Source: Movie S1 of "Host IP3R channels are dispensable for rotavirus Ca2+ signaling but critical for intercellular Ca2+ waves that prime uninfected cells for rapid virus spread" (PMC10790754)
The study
The authors film calcium in cultured cell monolayers inoculated with rotavirus, and use cells lacking the IP3 receptor, a host channel that releases calcium from the endoplasmic reticulum, to test what this channel does during infection.

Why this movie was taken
It is part of the basic description of calcium in unmodified-IP3R MA104 cells (vervet monkey kidney line). All cells stably express the cytosolic calcium sensor GCaMP6s (green, brighter when calcium rises). Left panel, "Mock": inoculated with medium only. Right panel, "SA11-mRuby": inoculated with recombinant rotavirus SA11 that expresses the red protein mRuby3 from viral gene 7, so red (orange or yellow where it overlaps green) reports viral gene expression. The methods give a low dose (MOI 0.01), inoculum removed after 1 h, and widefield 20× imaging at 37°C. The printed clocks run from 0.0 to 9.5 h (mock) and 9.6 h (virus); whether zero is the time of inoculation or the start of imaging is not stated. Frame interval not stated. Scale bars 50 µm.

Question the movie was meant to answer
How does cytosolic calcium behave over time in mock- and virus-inoculated monolayers, and in which cells, if any, does it change?

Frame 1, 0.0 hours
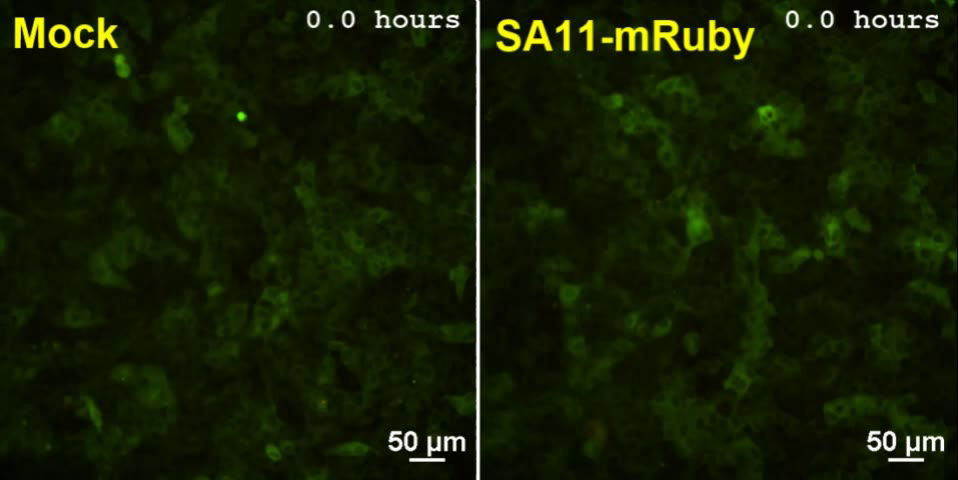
Both panels show near-confluent MA104 kidney epithelial cells holding cytosolic calcium mostly low. Such cells normally keep it near 100 nM by pumping calcium out across the plasma membrane and into the endoplasmic reticulum (ER), leaving a steep gradient that opened channels can quickly release. The IP3 receptor is one such ER channel, opened when surface receptors generate IP3. In earlier work, rotavirus disturbed this balance through NSP4, a viral protein that leaks ER calcium and triggers entry from outside, and infected cells released ADP that evoked calcium waves in uninfected neighbours through P2Y1 receptors (PMC7891116). At this low dose, few cells should be infected first, so the movie can test whether calcium changes stay in those cells or reach others.

At clock zero, GCaMP6s is dim in most cells of both monolayers, often outlining darker nuclei because the sensor is largely cytosolic. A few cells are brighter, including several in the inoculated monolayer, but one frame cannot separate raised calcium from higher sensor expression or cell rounding; the compact bright body in mock is probably a rounded or dying cell. Faint reddish specks occur in both panels and are probably background. One cell-sized reddish spot low in the inoculated monolayer stands out more, at about twice the red signal of its surroundings, but cannot yet be told from autofluorescence.

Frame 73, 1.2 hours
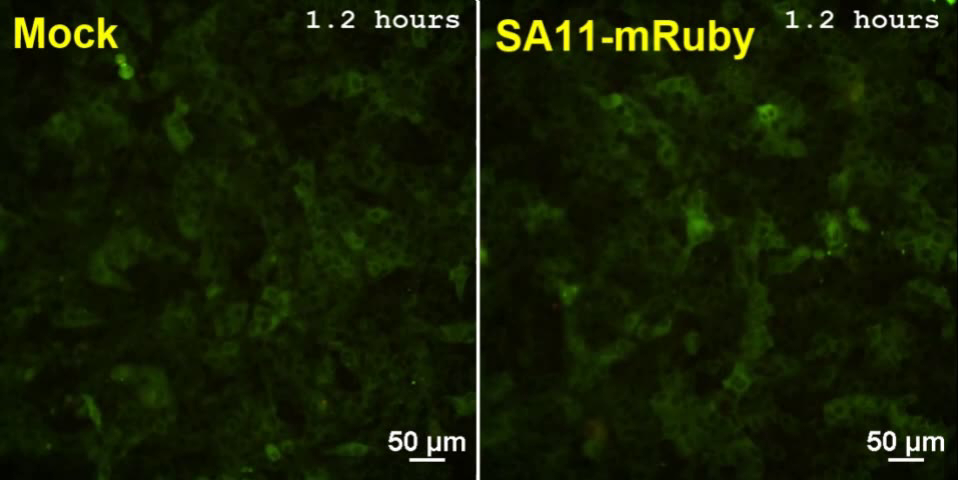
Calcium waves are already running in the inoculated monolayer: two sites recruit patches of neighbours again and again, while mock shows only small flickers. At one field edge, cells light up about a dozen times from the first few minutes on, in arcs up to 330 µm long that reach about 135 µm into view, so their source probably lies just outside. Near the top, a disc about 190 µm across lights up at 0.8 h and again, about 220 µm across, at 1.1 h. Each wave is nearly gone a minute or two later. GCaMP6s returning to baseline in the same intact cells means calcium rose and was pumped away, rather than the cells dying. The rounded, sharp-edged patches suggest a messenger spreading from a source. ADP acting through purinergic receptors and IP3-gated ER release fits the earlier work, but gap junctions remain possible, and the spread is too fast to be resolved here.

A faint reddish cell becomes just visible near the upper disc's centre by about 1.1 h and could be early mRuby. Elsewhere, one cell and then a group about 135 µm across flash at 0.2 h without visible mRuby. Mock shows a single-cell rise at 0.6 h and a small group at 0.9 h. Mock's compact bright body vanished by 0.2 h, so it was probably loose material or a detached cell.

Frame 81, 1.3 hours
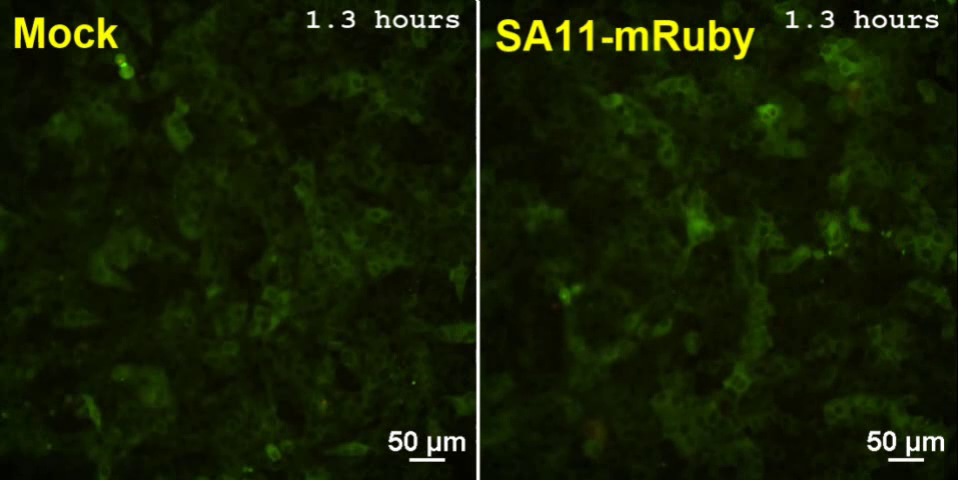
The upper site in the inoculated monolayer is now firing every two minutes or so, as expected of a cell that releases a messenger in pulses. Within about 0.1 h, a few adjacent cells brighten, then a disc about 200 µm across lights up and returns nearly to baseline. A larger burst follows, about 380 µm wide and cut off by the field edge; it appears whole within one minute, so calcium rises spread over some 200 µm in less than that. All three overlap around one spot. Core cells respond to both large bursts, so they clear calcium and regain responsiveness within minutes. The differing radii probably reflect how much messenger, perhaps ADP, is released each time. After the largest burst, some outer cells stay bright while those near the centre are already dim, consistent with later activation or slower recovery there.

At the shared centre sits the faint reddish cell, now slightly brighter than before and still visible when GCaMP6s is low, so it could well be early mRuby in an infected source cell. Mock stays quiet apart from one cell at its field edge.

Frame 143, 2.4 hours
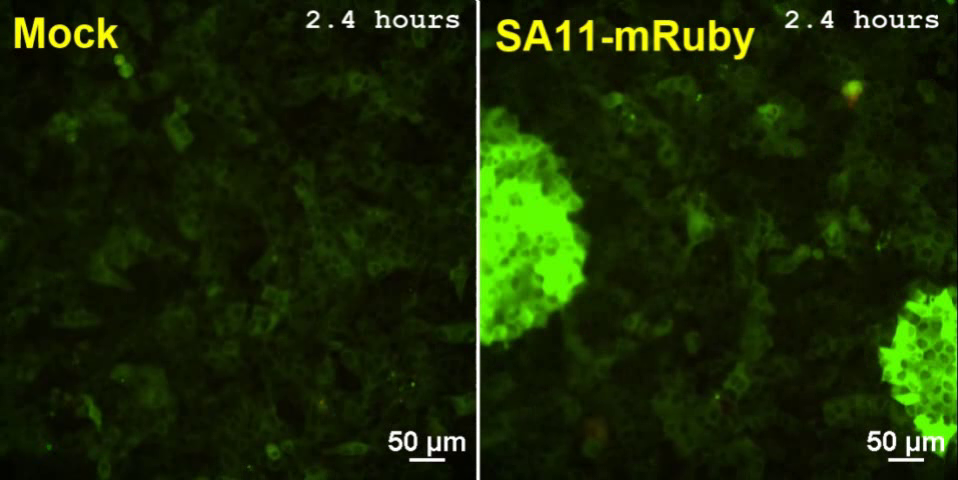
The inoculated monolayer now has at least three separate calcium sources, with local pulses rather than one tissue-wide rise. The upper site recruits its neighbours about a dozen times, mostly as patches 100-280 µm across, and reaches about 230 µm from its centre at 2.3 h. A source at another field edge begins to recruit neighbours at 1.3 h, about 70-90 µm into view, and reaches 160-180 µm by 2.3-2.4 h. Cells at the opposite edge keep responding, at 1.4-1.5, 1.8 and 2.4 h. Neighbours fall close to baseline within minutes of each pulse. Cells between the territories stay dim, so a messenger probably falls below threshold with distance.

The reddish cell at the centre of the upper site strengthens into clear mRuby, and its own GCaMP6s signal flickers between waves. The edge source turns faintly reddish by about 2.1 h, well after its first waves. That pairing strengthens the case that infected cells, making early mRuby, drive calcium rises in cells without detectable mRuby. The lower reddish spot, visible from the start and hardly changed, stays quiet, so reddish signal alone does not predict firing. Mock fires one burst about 120 µm wide at 1.8 h, gone within two minutes, so a single burst does not require infection.

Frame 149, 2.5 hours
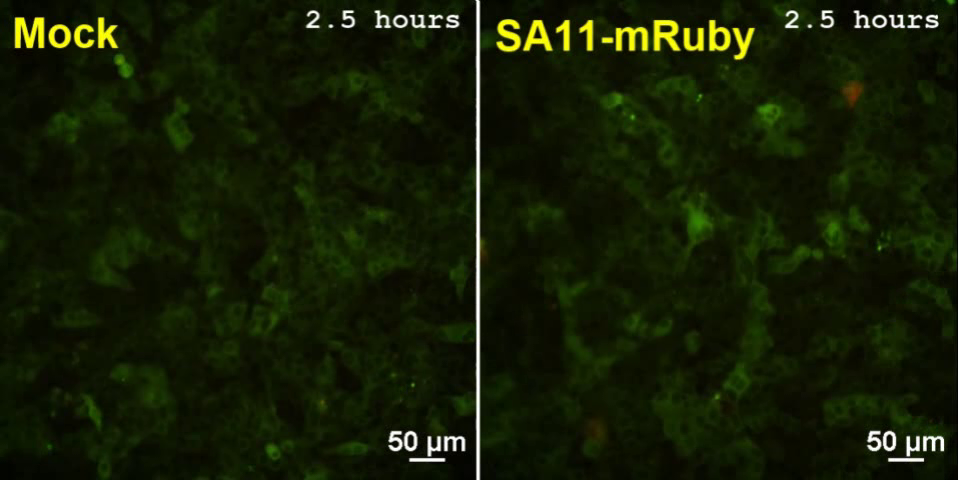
Several sources in the inoculated monolayer now pulse independently, and their neighbours recover and respond again within minutes. Around the reddish edge cell, the lit patch shrinks, but outer cells that had dimmed then brighten weakly while the core darkens. This is therefore probably another wave caught late, not simple decay. Next, GCaMP6s rises at the reddish cell itself, with hardly any neighbour response. Shortly afterward a compact patch lights up around it, reaching about 75 µm into view and then vanishing by 2.5 h. A source rise without a burst suggests that messenger release, perhaps of ADP, is variable or occasionally subthreshold; sparse sampling could also miss brief waves.

The opposite patch goes quiet and fires once more, out of step with the first, though its source is out of view or unmarked. The upper reddish cell loses its GCaMP6s signal, and weaker neighbour brightening follows later. Its persistent red signal without raised calcium makes sensor bleed-through unlikely and fits mRuby. The lower reddish spot stays quiet, and mock shows only one weakly glowing cell at its field edge.

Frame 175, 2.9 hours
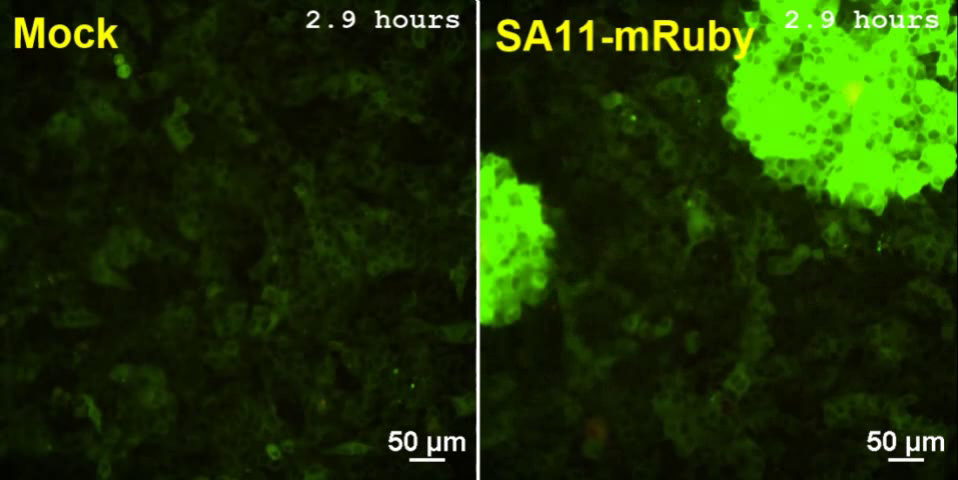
The upper mRuby-positive cell now acts as a strong calcium source. It lights a few touching neighbours at 2.5 and 2.8 h and a weaker patch about 200 µm wide at 2.7 h. By 2.9 h, cells without detectable mRuby have lit up around it in a near-circle reaching 170-180 µm, cut off by the field edges. That centring strongly supports an infected cell signalling to others. A round front fits an extracellular messenger, probably ADP, diffusing outward and triggering IP3-gated ER release. The abrupt boundary suggests a response threshold, although display saturation hides any gradient within the patch.

The edge source fires throughout, at intervals of a few minutes. Its reach is about 100 µm at 2.5 h, 170 µm at 2.6 h and almost 200 µm near 2.75 h, then falls to 75-90 µm before a wave of about 110 µm at 2.9 h, so pulse strength varies rather than steadily growing. Cells between the two patches stay dim, so both waves remain local. The opposite edge responds only weakly at 2.6 h; the lower reddish spot and mock stay quiet, except for one mock edge cell.

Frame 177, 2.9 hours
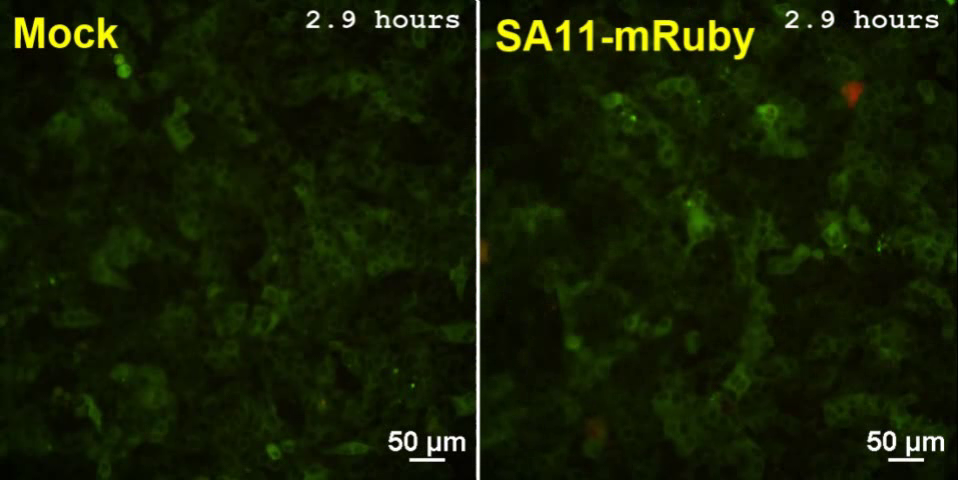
Both calcium waves end within 0.1 h, because cells pump calcium back into the ER and out across the plasma membrane faster than messenger re-excites them. The whole upper patch falls almost to baseline with its cells still in place, so this was signalling rather than lysis. Recovery is uneven: a cluster about 100 µm from the source and a few scattered cells stay raised after the core has dimmed, and the cluster is still slightly bright at the end. Those cells may have fired later or clear calcium more slowly, though higher sensor expression would look similar.

The source cell loses its GCaMP6s signal too, leaving mRuby distinct and confined to it. At this stage, an infected cell therefore pulses and recovers rather than holding calcium visibly high. Neighbours that joined the wave show no mRuby, so calcium signalling has travelled far beyond detectable viral gene expression. The edge source likewise falls back to mostly mRuby. The lower reddish spot and mock stay quiet.

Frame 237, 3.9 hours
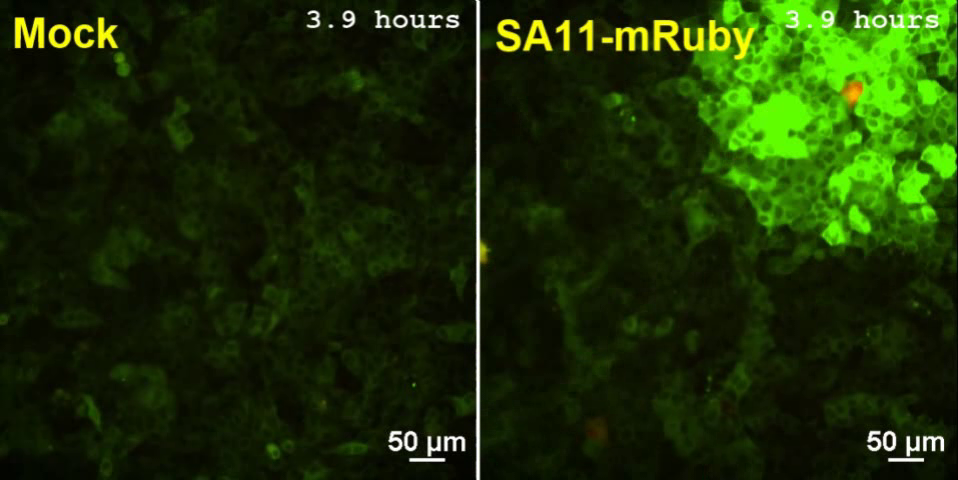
Both infected sources recruit their neighbours many times, each on its own schedule. The edge source fires more than a dozen waves whose reach varies widely, to nearly 240 µm into view at 3.0 h, about 190 µm at 3.3 h and about 280 µm at 3.7 h, each gone within a few minutes. From about 3.5 h its GCaMP6s signal often stays raised while its neighbours are dim, so calcium in an infected cell can rise without an accompanying wave.

The upper cell's mRuby strengthens steadily, consistent with continuing viral gene expression. It recruits patches at 3.0, 3.2 and 3.3-3.4 h, and by 3.9 h sits within one reaching about 220 µm, wider than its 2.9 h wave, probably through greater messenger release. The cluster about 100 µm away, slow to dim last time, has stayed brighter at baseline and now saturates, which favours higher sensor expression there.

At 3.8 h a wave some 310 µm wide enters from beyond the lower field edge. The lower reddish cell lights with the cells around it, so it probably responds here rather than leads. A patch about 180 µm wide flashes once at 3.5 h without visible mRuby. Mock fires one burst about 110 µm wide at 3.0 h.

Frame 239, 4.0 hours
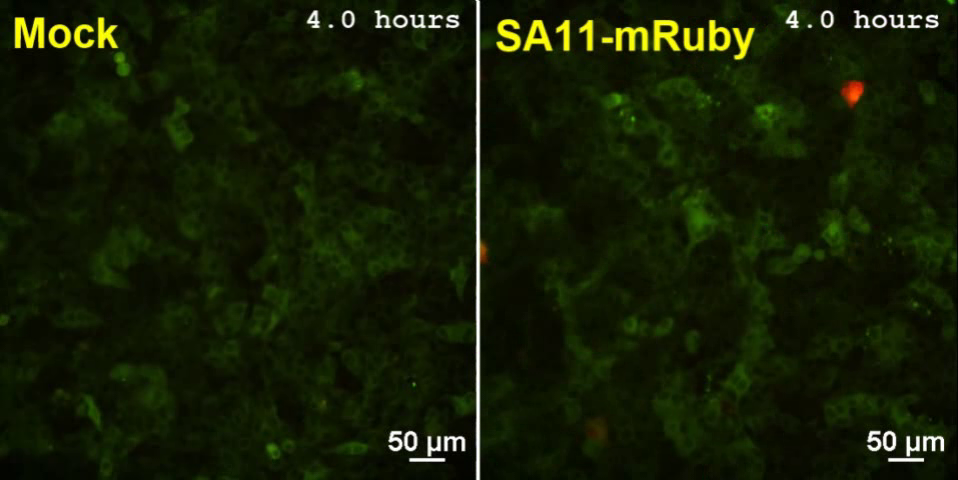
The larger wave ends as quickly as its predecessors, so calcium clearance keeps pace even when more cells are recruited. Nearly the whole patch drops close to baseline within 0.1 h, with its cells still in place. Most of the fall comes first, then a slower tail in the cluster about 100 µm from the source. Because that cluster keeps fading but stays slightly brighter than its neighbours, slower clearance probably adds to higher sensor expression. Cells around the source finish a little dimmer than those beyond the patch, perhaps a brief undershoot as stimulated pumps refill the ER, though uneven expression could look similar.

The source loses its GCaMP6s signal with the wave, leaving bright mRuby in a cell of unchanged shape, so it still restores low calcium despite strong viral gene expression. The edge source also falls back to mostly mRuby, so its rise was not permanent. The lower reddish spot and mock stay quiet.

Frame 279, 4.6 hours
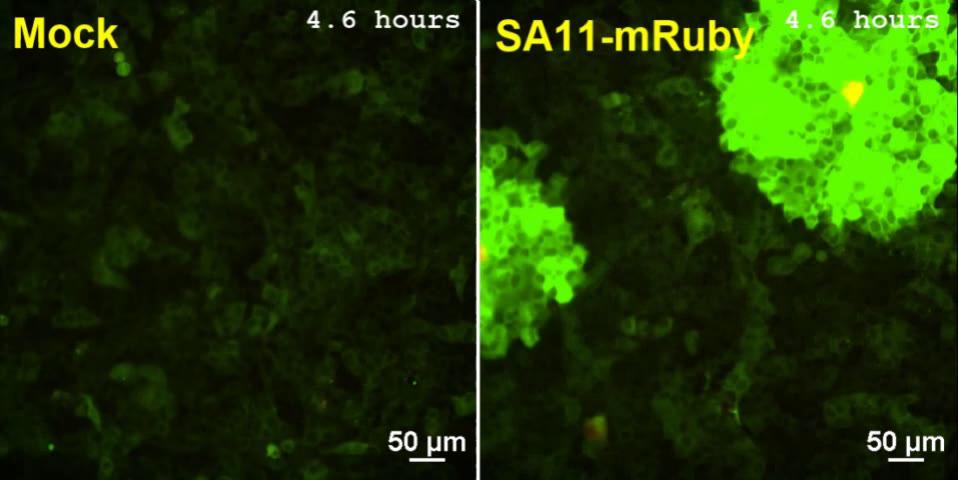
The lower mRuby cell has become a third source. At 4.5 h its GCaMP6s signal rises sharply and a disc about 110 µm across lights up around it; two to three minutes later a patch about 200 µm across follows, and another at 4.6 h, both falling back within minutes. Its mRuby, faint and almost constant since the start, is only beginning to climb, so it was probably at an earlier stage of infection.

The infected upper cell, after small responses earlier in the hour, recruits its neighbours at least five times between 4.4 and 4.6 h. One wave reaches about 180 µm at 4.4 h, a patchy ring follows while the source shows mainly mRuby, and the wave at 4.6 h reaches about 205 µm. Such quick re-firing suggests that the neighbours' ER stores refill and their receptors recover within minutes.

The edge source lights neighbours about 130 µm into view at 4.1 h, 115 µm at 4.5 h and 140 µm at 4.6 h. In one 4.1 h wave neighbours are bright while it shows mainly mRuby, so it probably recovered first. A patch crosses the lower field edge at 4.0 h, and the opposite edge flashes at 4.1 h. Mock shows one small cluster at 4.0 h.

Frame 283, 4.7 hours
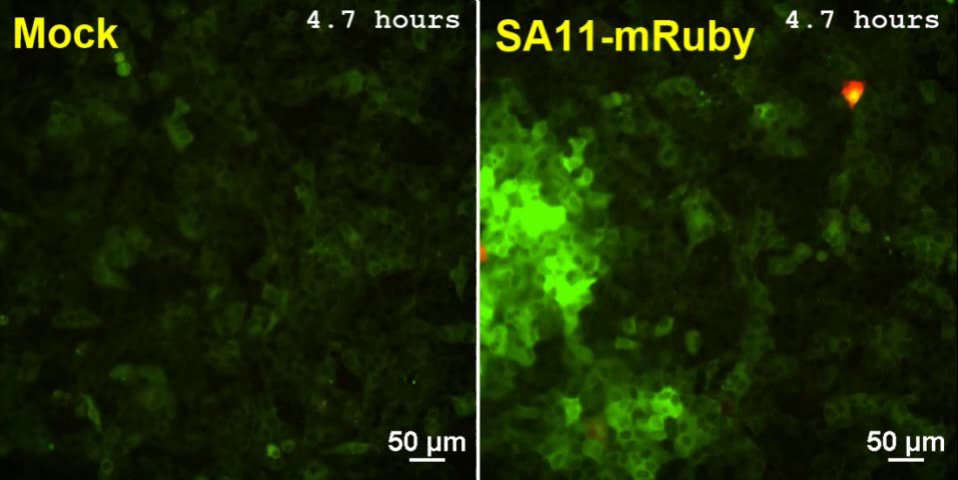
The lower mRuby cell, a source since 4.5 h, drives its widest wave so far. Cells up to about 180-210 µm around it light up, then mostly dim by 4.7 h. It shows mainly mRuby during this wave, so its own calcium pulse was brief and already over when the neighbours were caught.

The upper wave shows how the signal travels. The source and its touching neighbours dim first, while cells about 35 µm beyond the previous boundary brighten a minute later, as expected for a messenger spreading outward from an infected cell. The rest then recovers.

The edge source's neighbours fall almost to baseline, then respond again to about 165-170 µm, and this territory now meets the lower one. Uninfected-looking cells between sources may therefore soon receive signals from both. Another patch, about 290 µm wide, flashes at the lower field edge; mock stays quiet.

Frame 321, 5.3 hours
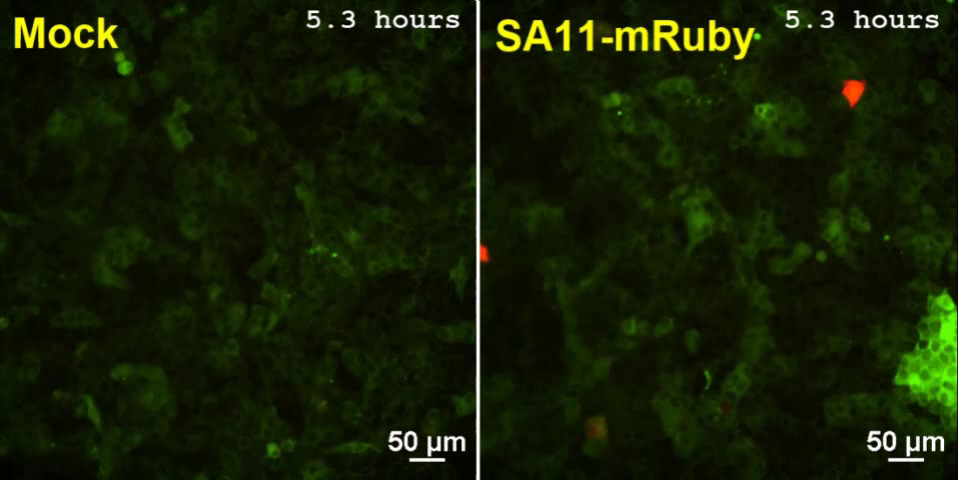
All three infected sources keep driving waves, and the lower and edge territories now meet. The lower mRuby cell fires every few minutes: its neighbours light up over about 260 µm at 4.8 h, 260 then 310 µm at 5.0 h, 260 µm at 5.2 h and almost 350 µm at 5.3 h. Between large waves only a few adjacent cells respond, and at 5.1 h its own GCaMP6s signal is raised while its neighbours are at baseline, so this infected cell too can raise calcium without recruiting others. Several waves end as bright rings around dim cores, as expected if cells nearest the source fired and recovered first.

The edge source reaches about 145 µm at 4.8 h and nearly 170 µm at 5.1 h. The upper source reaches about 145 µm at 4.8 h, 110-115 µm at 4.9 h and 100 µm at 5.2 h. Reach therefore varies without a shared decline, which argues against lasting desensitisation of neighbours' purinergic receptors. At 5.0 h the edge patch and the lower ring touch, so the cells between lie within range of both.

By the last view all three are quiet, while another patch lights up at the opposite edge, its source probably out of view. Mock fires one burst about 90 µm wide at 5.2 h, gone a minute later.

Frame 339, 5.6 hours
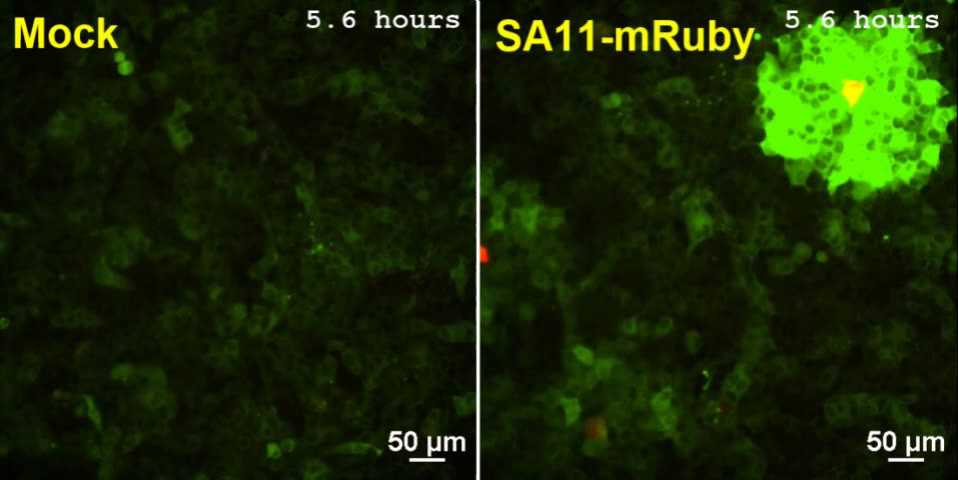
The lower infected cell now shows the order expected of a source: its own calcium recovers before that of its neighbours. At 5.3 h its GCaMP6s signal is high within a compact patch about 130 µm wide; a minute later it shows mainly mRuby while patchy neighbours up to roughly 90 µm away still glow. Further rounds follow at 5.5 and 5.6 h, the latter a ring reaching about 130 µm around a dimmer core. Its own pulse is therefore brief, as expected if ADP is released during that pulse.

The upper source, quiet since 5.2 h, fires at 5.6 h with its own GCaMP6s signal raised, lighting cells 130-150 µm around it. Its smaller waves earlier therefore did not reflect lasting messenger depletion or receptor desensitisation. The edge source drives waves of about 165 µm into view at 5.4 h, 110-125 µm at 5.5 h and 120-130 µm at 5.6 h, with its own signal sometimes raised alone between them; neighbours glow weakly at the end. The opposite patch recovers by 5.4 h; mock stays quiet apart from one cell.

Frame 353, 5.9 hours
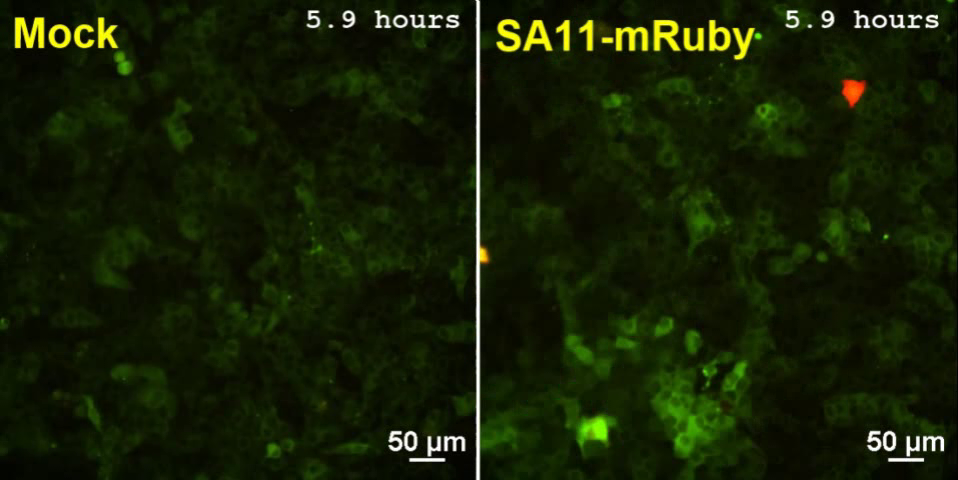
The infected cells now overlap in reach, and uninfected-looking cells between them probably decide how far each wave travels. The lower source lights patches about 330 µm wide at 5.7 h and 260-300 µm wide minutes later, each clearing within about 0.1 h. The edge source, after two small neighbour responses, fires its widest wave yet at 5.8 h, reaching about 300 µm into view. One minute later the lower source fires its own widest, about 400 µm across. Within about 185 µm of it nearly all cells light, including those the edge wave had just reached. Farther out, only about 4% of the cells lit a minute earlier become strongly bright, against about 35% of the others. Partly desensitised purinergic receptors or unfilled ER stores could explain this, as could uneven messenger spread.

By 5.9 h the edge wave is gone, though its source stays raised. The lower source is strongly raised while scattered cells up to about 200 µm away glow and many nearer ones are dim, as in a wave's late phase, so a source can also remain raised after its neighbours recover. The upper source recovers by 5.7 h, then lights a patch about 180 µm wide at 5.8 h. Mock stays quiet.

